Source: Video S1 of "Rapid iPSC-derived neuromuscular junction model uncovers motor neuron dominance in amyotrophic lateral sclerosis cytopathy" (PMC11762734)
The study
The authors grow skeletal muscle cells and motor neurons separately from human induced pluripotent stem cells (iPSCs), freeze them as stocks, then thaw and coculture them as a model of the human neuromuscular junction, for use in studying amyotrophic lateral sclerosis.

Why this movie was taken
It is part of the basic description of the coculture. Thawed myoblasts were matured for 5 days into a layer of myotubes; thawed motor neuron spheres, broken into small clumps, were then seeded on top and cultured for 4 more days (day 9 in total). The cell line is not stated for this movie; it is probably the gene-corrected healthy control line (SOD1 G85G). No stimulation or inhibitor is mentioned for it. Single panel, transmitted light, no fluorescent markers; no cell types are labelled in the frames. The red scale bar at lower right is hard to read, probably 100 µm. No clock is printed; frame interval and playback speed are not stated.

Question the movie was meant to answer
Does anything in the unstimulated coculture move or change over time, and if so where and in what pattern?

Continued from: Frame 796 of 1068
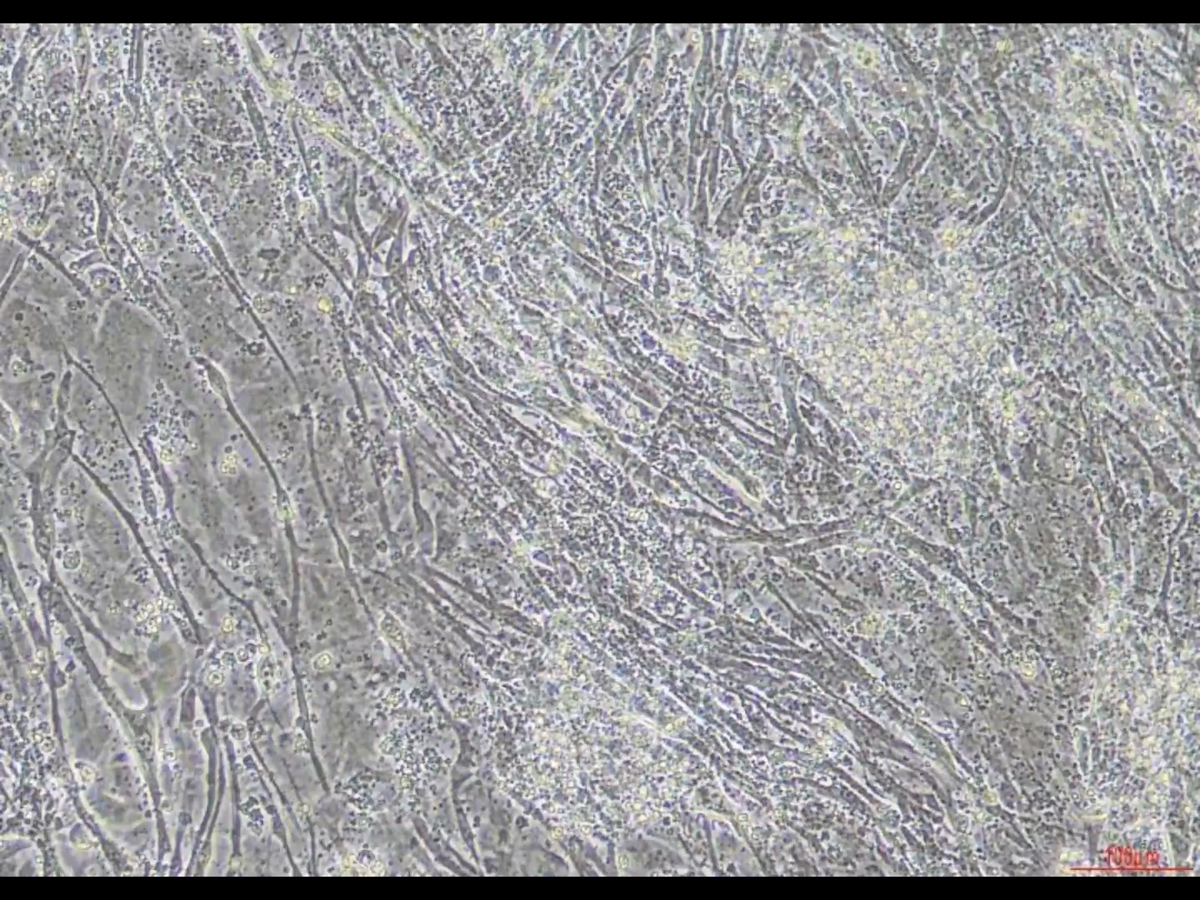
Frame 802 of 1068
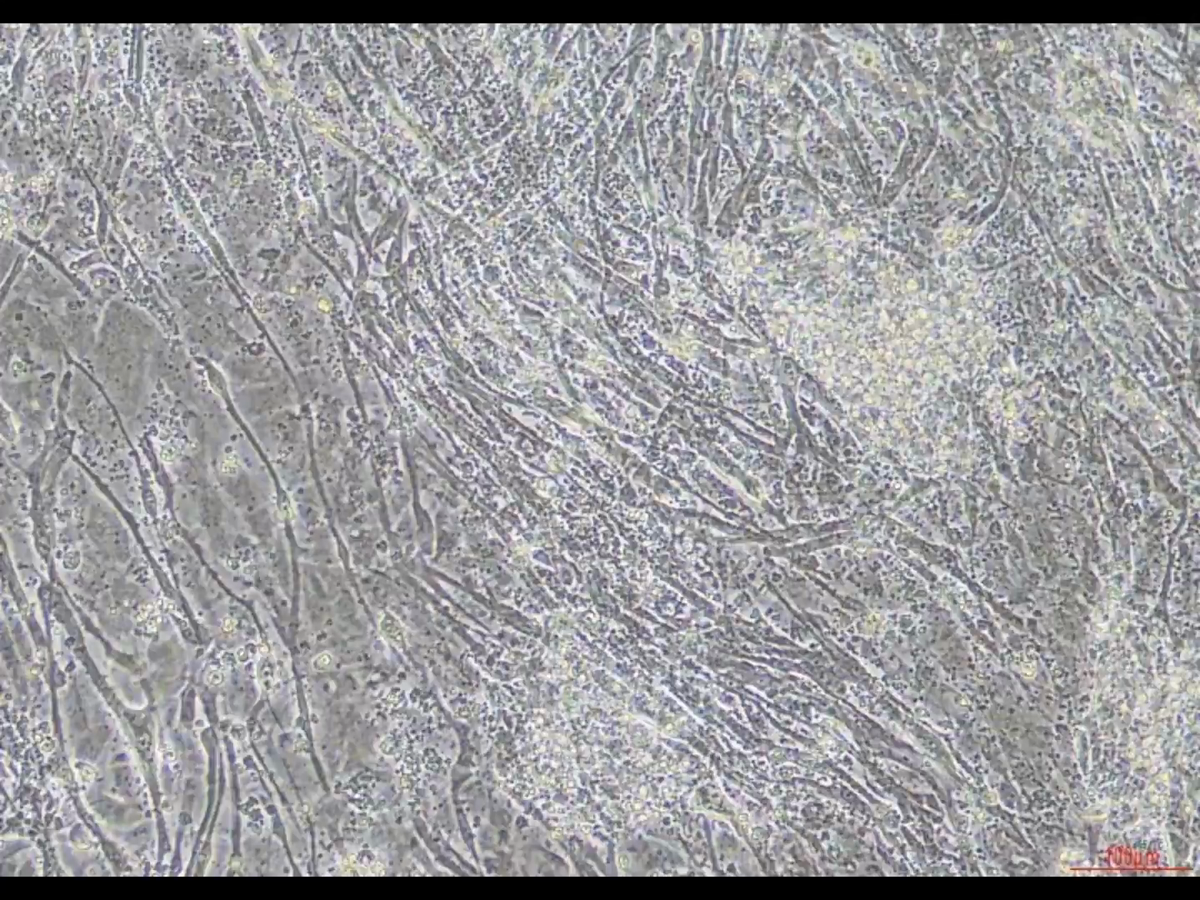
The myotubes stay at rest length over these six frames. Texture changes most in the upper part of the band, between the sparser side and the large probable motor neuron clump. The long fibres there keep their curve, the pale spindle-shaped gaps keep their length, and the V-shaped junction near the clump stays put. The packed bundle and the mid-band strand have relaxed to close to their earlier layout and do not move. The finer detail sharpens without a shared shift along the fibres, which compression could produce.

At near real-time playback this is about 0.2 s, so the rest here mainly confirms that the wide contraction did not lead straight into another. The band has now been active three times along the same mid-band strand, with different numbers of neighbours joining in, and once in a separate strand beside the lower clump. Such irregular activity could come from occasional motor neuron firing or from the muscle itself.

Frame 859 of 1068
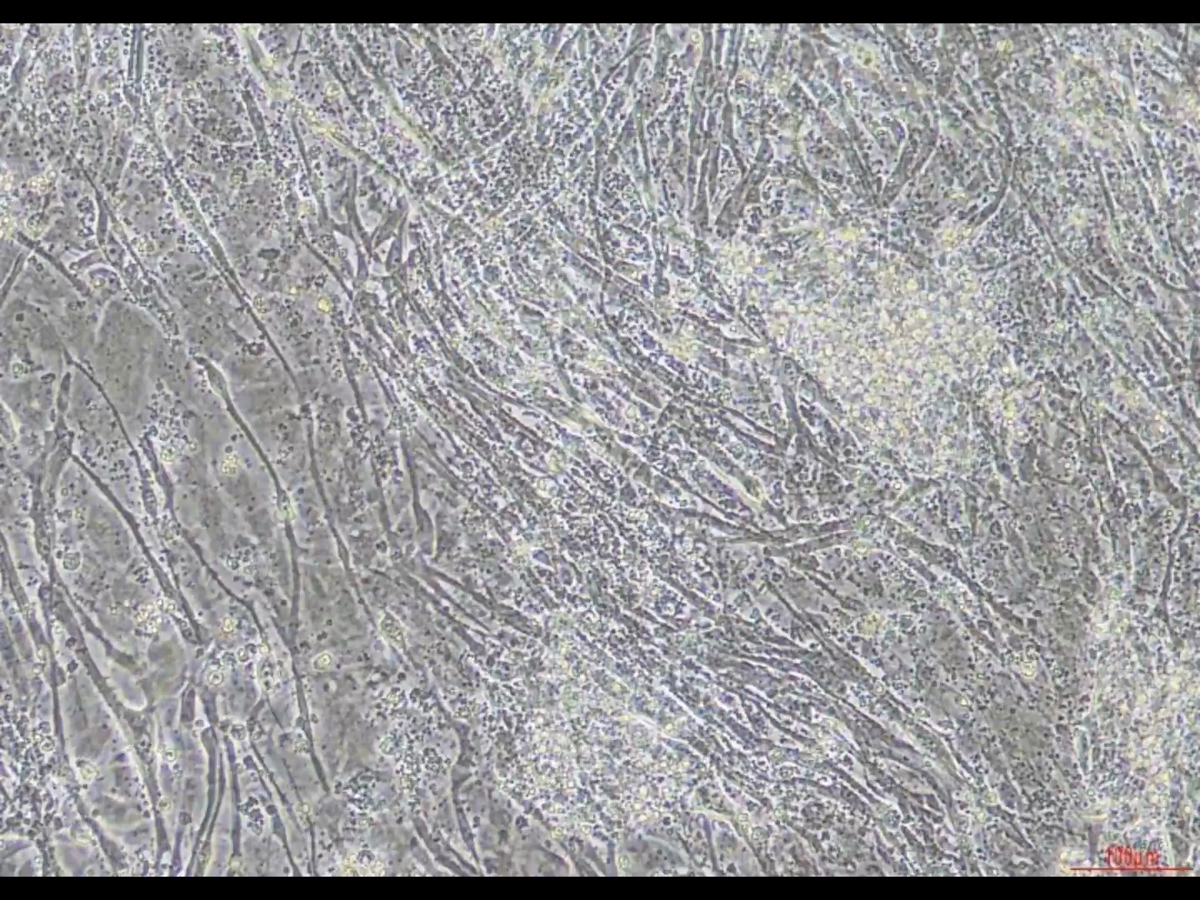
The myotubes on the sparser side now contract, while the band stays at rest. Near frame 829, the single fibres along the outermost margin begin to move, and by frames 835-841 they have shifted by up to about 4.6 µm. One is pulled along its length, and two neighbours are drawn toward each other as they tighten over the flat cells between them. Fibres farther along the same margin peak slightly later. By the end of the interval the movement has largely reversed, with roughly a quarter left. The single fibres nearer the band do not move, and neither do the band or the clumps.

The sparser-side fibres are therefore excitable and contractile, and they act independently of the band. They lie away from the clumps visible here, so proximity to a clump is not required; thin axons not visible at this contrast could still reach them, or they could fire spontaneously. The slight delay along the margin could mean successive recruitment or passive drag. At near real-time playback, the contraction and most of its relaxation take about a second, again slow for muscle and fitting an immature state.

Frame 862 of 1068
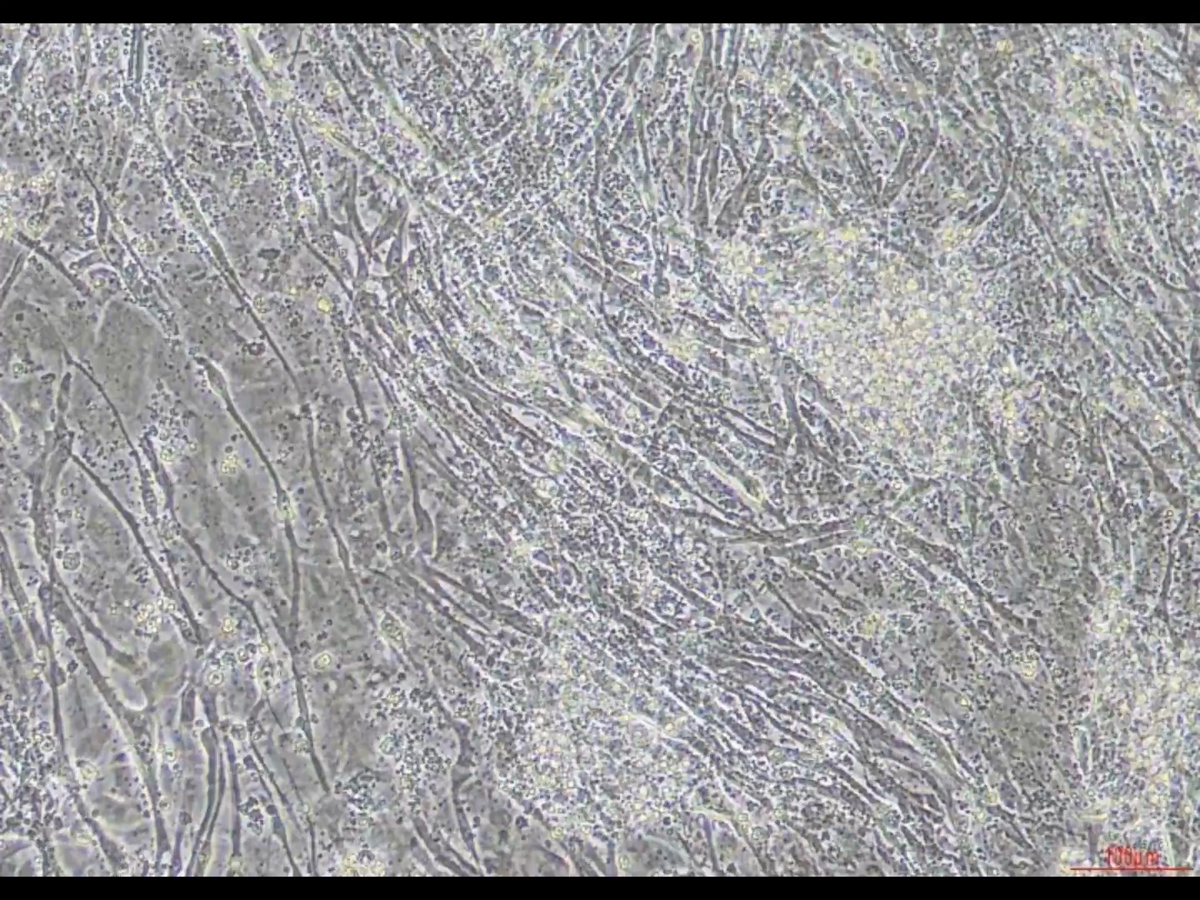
The myotubes show no new contraction over these three frames. The outer sparser-side fibres are close to rest but still displaced by about a micrometre from their starting position, the tail of the contraction just seen. In the central band, the mid-band strand, the packed bundle and the crossing fibres hold their lengths, and the rounded cells lodged in mid-band are not carried along. Fine detail changes across fibres, granular debris and the adjoining probable motor neuron clump alike, which fits compression better than sarcomere shortening.

At near real-time playback this is only about a tenth of a second, so little can change. The remaining displacement suggests that the last part of relaxation is slow, probably because the final calcium is removed slowly or because adhesions and soft neighbouring cells creep back after being stretched. The band has rested for several seconds since its wide contraction and was not set off by the sparser-side one, which again points to separate triggers.

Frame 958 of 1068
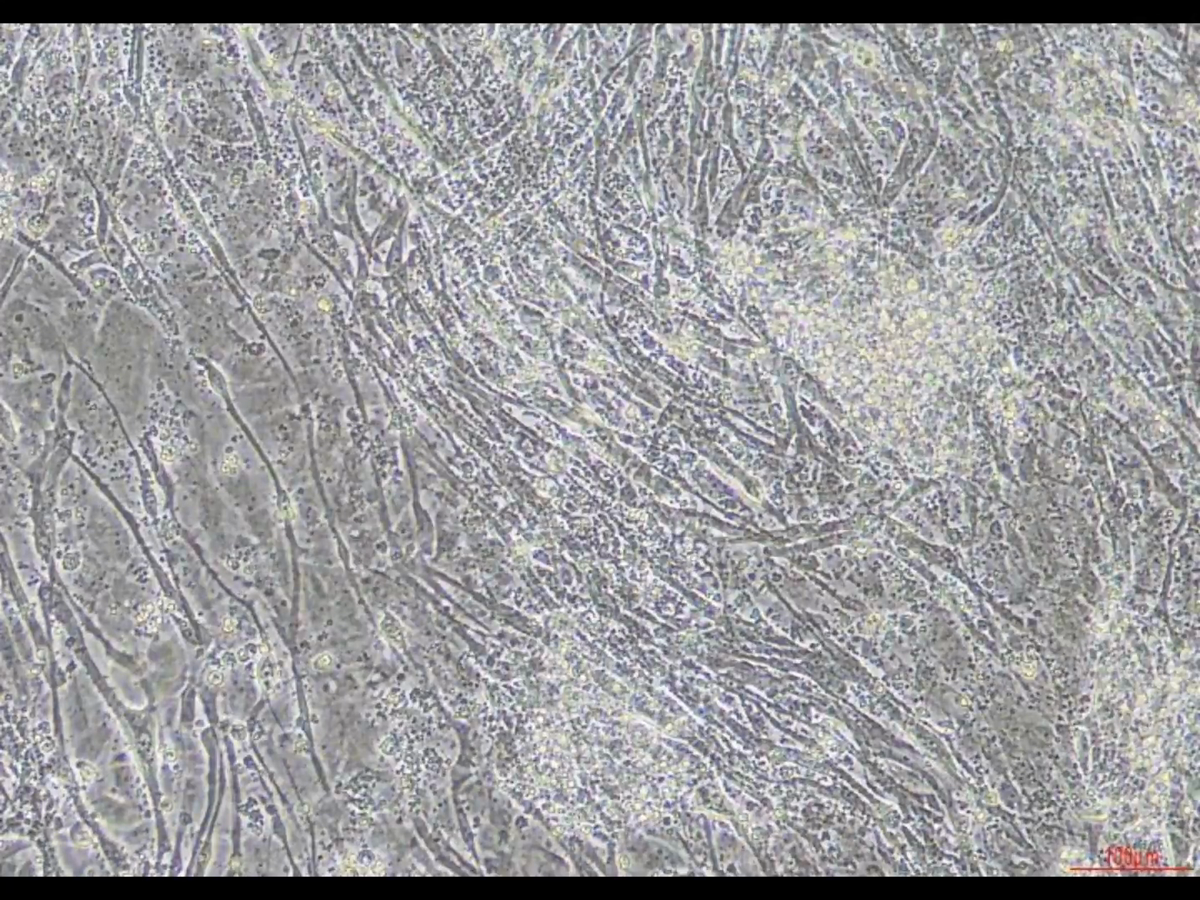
The myotubes show no new contraction in this interval. The outer sparser-side fibres creep the last micrometre back toward their starting position, reaching within about a third of a micrometre by the end. In the band, the mid-band strand, the packed bundle beyond the lower probable motor neuron clump and the crossing fibres do not shift, and the clump margins are not tugged.

The creep is far slower than active relaxation, which took about a second, so it is probably viscoelastic recovery of attachments and neighbouring cells and not continuing muscle activity. The band has been quiet for probably about eight seconds since its wide contraction.

The activity is irregular, and occasional motor neuron bursts or chance depolarisations of the muscle membrane would both fit. Blocking nicotinic receptors could separate these, since nerve-driven twitches should stop while muscle-generated ones persist; in human myotube and rat spinal cord cocultures, such blockers stopped contractions (PMC7599749), though in some cultures only partly (PMC7909653).

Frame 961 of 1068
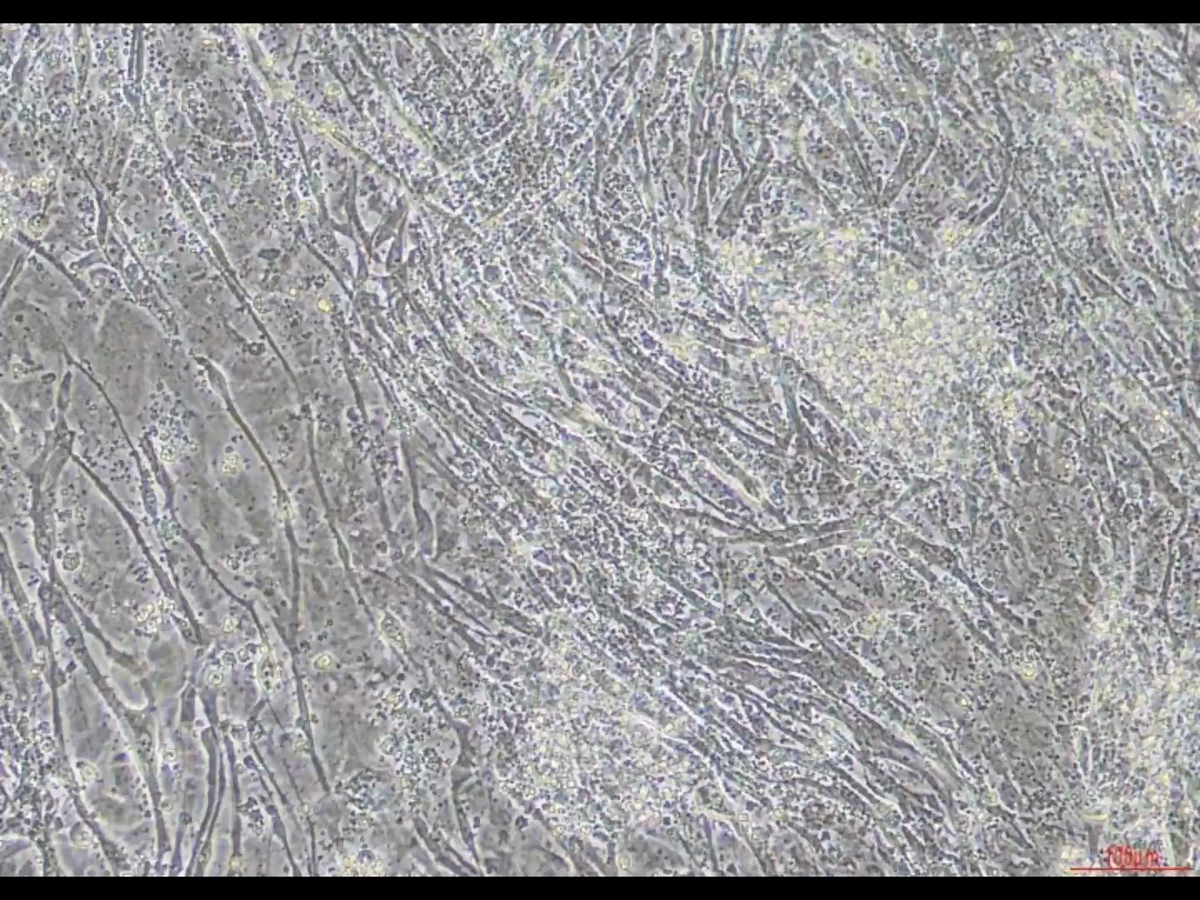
The myotubes stay at rest length over these three frames, with no contraction I can resolve. In mid-band and toward the sparser side, the paired fibres keep their bend and blunt lower ends. The spindle-shaped gap near the large probable motor neuron clump keeps its length, and the rounded cells between fibres are not carried along. Fine detail sharpens over muscle, debris and the lower clump alike, without the shared pull along the fibres that sarcomere shortening would produce.

Similar crisping has come roughly every 160 frames, a regularity that fits video compression and should not be counted as a contraction rhythm. The contractions differ from it plainly: they displace particular strands by micrometres, in opposing directions along the fibres, and then reverse, and they come at irregular times. At near real-time playback this interval is only about a tenth of a second, so it leaves the trigger of those contractions unresolved.

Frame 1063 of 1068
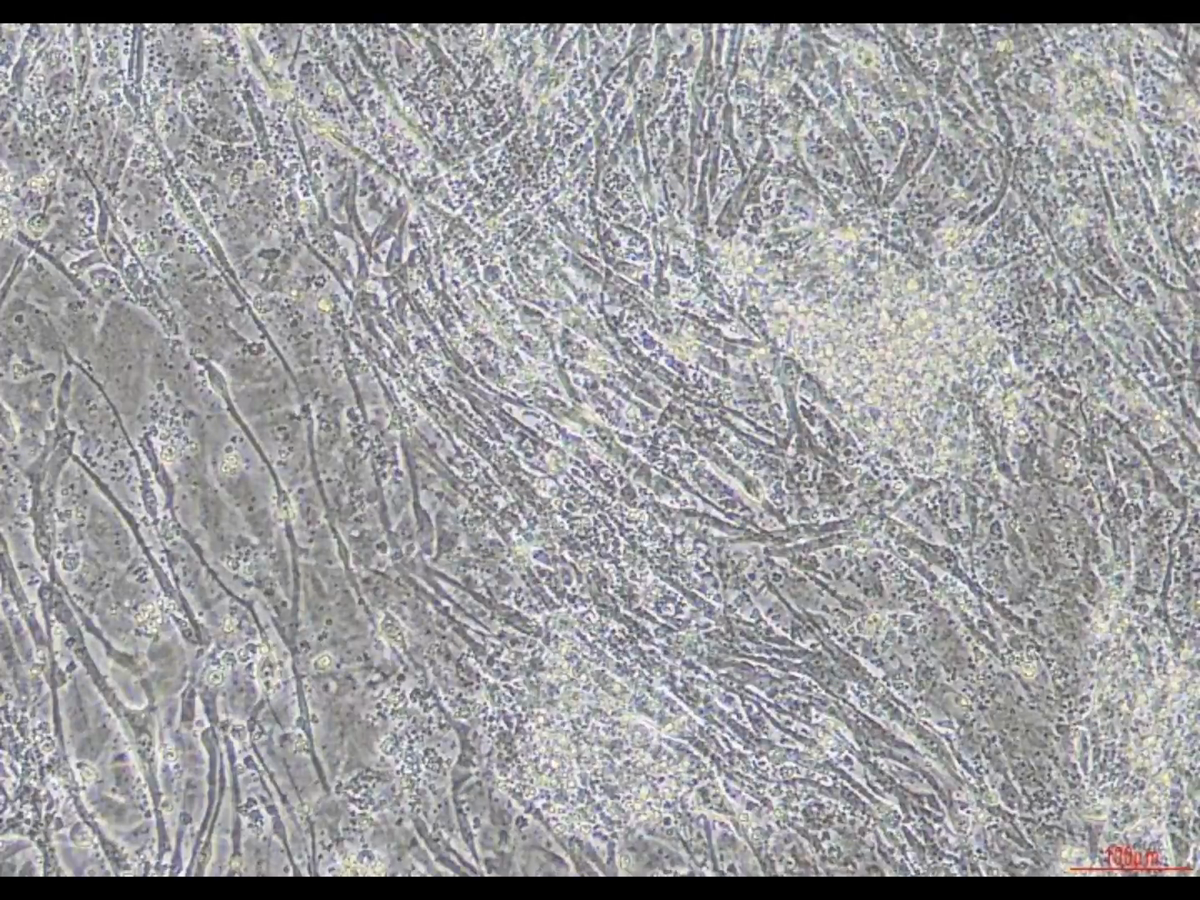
The myotubes end the movie at rest length, with no new contraction. The mid-band strand, the packed bundle beyond the lower probable motor neuron clump, the crossing fibres and the sparser-side fibres hold their positions to within about half a micrometre. This quiet stretch, probably more than six seconds since the sparser-side contraction died away, is among the longest in the movie.

Across the movie, the muscle layer contracts in five clear, local episodes, without a fixed rhythm. The mid-band strand takes part in three of them, twice followed by the outer bundle fibres and once together with much of the band. A strand beside the lower clump and the outer sparser-side fibres each contract once on their own. Every episode reverses, so the layer keeps its attachments and its excitation-contraction machinery works. The separate timing suggests several independent triggers. Motor neuron drive and spontaneous muscle firing would both fit, and neither is shown. Recording calcium while stimulating the neurons, then blocking nicotinic receptors, would test the connection directly.

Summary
This coculture pairs the two halves of the motor unit. Motor neurons should release acetylcholine onto myotubes, whose depolarisation triggers calcium release and sarcomere shortening. Adhesions and elastic neighbours then restore fibre length once calcium is pumped back. The myotubes form a dense, aligned band beside probable motor neuron clumps, with single fibres over flat cells on the sparser side.

The unstimulated muscle contracts in five clear local episodes, each shifting fibres by about 2-5 µm and then reversing. Near frame 181, a strand in mid-band shortens, followed about 12 frames later by outer fibres of the packed bundle beyond the lower clump. Near frame 379, a different strand beside the lower clump contracts. Near frame 517, the first sequence repeats almost exactly. At frame 721, after a weak pull at 715, the same strand, much of the band and the packed bundle contract together, moving about a quarter of the field. Near frame 829, the outer sparser-side fibres contract alone. No further contraction occurs after that. If playback is near real time, the culture is seen for about 34 seconds and each episode lasts from half a second to over a second, plus a slow tail.

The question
Yes, the unstimulated coculture moves. The movement is intermittent, local shortening along myotubes, in the band at frames 181, 379, 517 and 721 and in the outer sparser-side fibres at 829. Its pattern is irregular: the gaps between onsets are about 198, 138, 204 and 108 frames, followed by quiet to the end. Different sets of fibres act at different times, and the mid-band strand takes part in three of the five. The probable motor neuron clumps do not move appreciably, and nothing grows or crawls. Field-wide sharpening every 160 frames is video compression and not activity. The movie does not show whether nerve or muscle triggers the contractions. In a human-rat coculture, contractions began about three days after innervation and were absent in myotubes without nerve (PMC7599749), but iPSC-derived myotubes can also contract spontaneously (PMC7712960).

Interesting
In two episodes the outer bundle fibres follow the mid-band strand by the same 12 frames, about 0.4 s at near real-time playback. This is much too slow for one action potential (150-200 cm/s in cultured rat myotubes, PMC5095645). Stretch, a slow calcium signal or a second motor input could link them. The lag is clear at the movie's coarse time steps, the cause a guess. Fast calcium imaging, with the strand cut or nicotinic receptors blocked, would test it.

The separate fibre sets resemble motor units, each with its own trigger, yet at frame 721 many act together. Converging motor input or electrical coupling between immature myotubes might recruit more fibres on some occasions. Confidence is low, because that wide contraction is seen once. Longer recordings with neuron stimulation and a gap junction blocker would separate these.

The outer bundle fibres relax over about a second, more slowly than the mid-band strand. Immature calcium reuptake, developmental myosin or softer attachments could each slow them. The difference recurs in all three episodes of the strand; its cause is unknown. Measuring calcium decay and fibre shortening together, then staining for myosin isoforms and the calcium pump, would tell them apart.

